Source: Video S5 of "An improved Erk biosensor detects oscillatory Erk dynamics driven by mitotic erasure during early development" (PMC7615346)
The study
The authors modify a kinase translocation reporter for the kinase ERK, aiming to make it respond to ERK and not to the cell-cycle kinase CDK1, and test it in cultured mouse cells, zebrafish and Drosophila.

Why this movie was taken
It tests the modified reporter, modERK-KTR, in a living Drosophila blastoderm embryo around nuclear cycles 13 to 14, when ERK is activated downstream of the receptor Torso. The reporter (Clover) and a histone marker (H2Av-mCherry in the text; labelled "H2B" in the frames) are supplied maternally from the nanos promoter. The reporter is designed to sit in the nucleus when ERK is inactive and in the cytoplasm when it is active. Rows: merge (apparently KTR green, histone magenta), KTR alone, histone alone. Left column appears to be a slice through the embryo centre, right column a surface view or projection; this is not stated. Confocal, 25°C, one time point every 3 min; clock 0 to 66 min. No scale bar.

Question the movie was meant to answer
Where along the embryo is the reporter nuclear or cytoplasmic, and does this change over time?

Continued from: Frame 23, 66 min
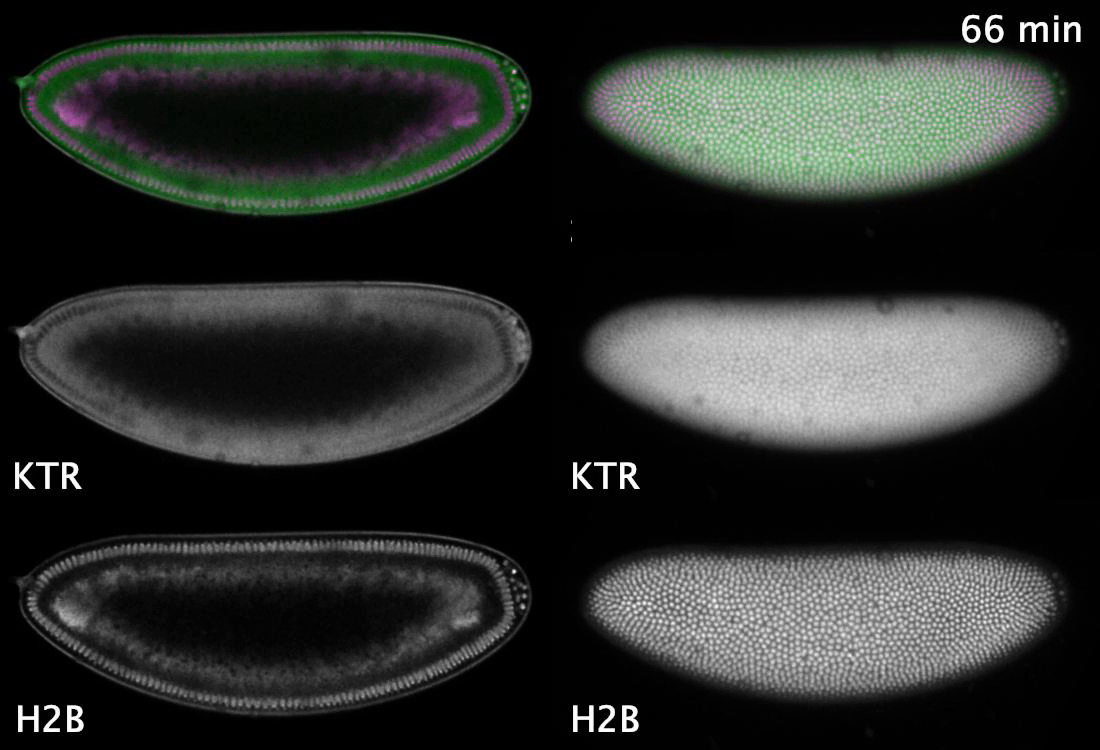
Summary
The embryo is a syncytium whose nuclei divide in shared cytoplasm, while Torso is known to activate ERK only at the poles. Mitosis dominates the reporter at first: KTR patches surround compact chromatin at both ends at 0 min, a mitotic wave carries patches inward from 6 to 9 min, and nuclei roughly double between 9 and 12 min. In the next interphase, probably cycle 13, polar nuclei fill with KTR and then empty: by 18 min nuclei near both ends are darker than their cytoplasm, most strongly at 21 min, while the trunk keeps KTR. A second mitotic wave between about 24 and 33 min erases this pattern, carrying bright KTR patches inward, probably as nuclear envelopes become permeable.

From 36 min, smaller, denser nuclei enter a long interphase, most likely cycle 14. Polar nuclei again exclude KTR while trunk nuclei keep it, and this holds to 66 min without chromatin condensation. Meanwhile the nuclei elongate perpendicular to the surface, and H2Av collects at the yolk border. Persistent polar export fits sustained ERK activity balanced against phosphatases.

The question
In interphase the reporter becomes cytoplasmic at both poles and stays modestly nuclear in the trunk, with a gradual transition between them. The movie shows this in cycle 13 (18 to 21 min) and cycle 14 (from about 36 to 39 min to the end); the cycle just before is too short and too mitotic to judge. The pattern does change over time. Mitosis replaces it with KTR patches that move inward, and trunk nuclei lose much of their KTR just before both divisions, at 6 and 24 min, but not during the long cycle 14. In cycle 14 the posterior edge stays about 16% of the length from its pole, while the anterior edge creeps inward from about 8 to 16%. The cycle 13 domains look wider, but the pre-mitotic loss may exaggerate that. Another movie of an anterior pole from this study, its reporter version not stated here, shows the same export, loss at mitosis and return. The movie cannot prove that Torso is the cause, nor measure CDK1 insensitivity without the original reporter beside it.

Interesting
1. Some pole-cell nuclei keep bright KTR spots beside excluding nuclei, through to 66 min. ERK may be low there, perhaps through Germ cell-less-driven Torso degradation. I am moderately sure of the spots, which match the brightest histone nuclei, and less sure of the cause. Imaging *germ cell-less* mutants in three dimensions, with phospho-ERK staining, would test it.

2. H2Av, but not KTR, gathers at the yolk border twice: from 18 to 27 min, evening out at mitosis, and again from about 42 min, with clumps near both poles by 51 min. Inward transport of H2Av-bearing lipid droplets is likely in cycle 14 (PMC6089599); nuclear uptake depleting the cytoplasm near the nuclei may explain the earlier band. A droplet dye, or *Jabba* mutants lacking the droplet anchor for H2Av, would test it.

3. KTR concentrates around mitotic chromosomes rather than simply dispersing, most clearly at 24–30 min. It may enter a spindle region that excludes organelles, or bind chromatin. I am fairly sure of the enrichment, unsure of the mechanism. Imaging free Clover and a non-phosphorylatable KTR with tubulin and envelope markers, every few seconds, would separate these.

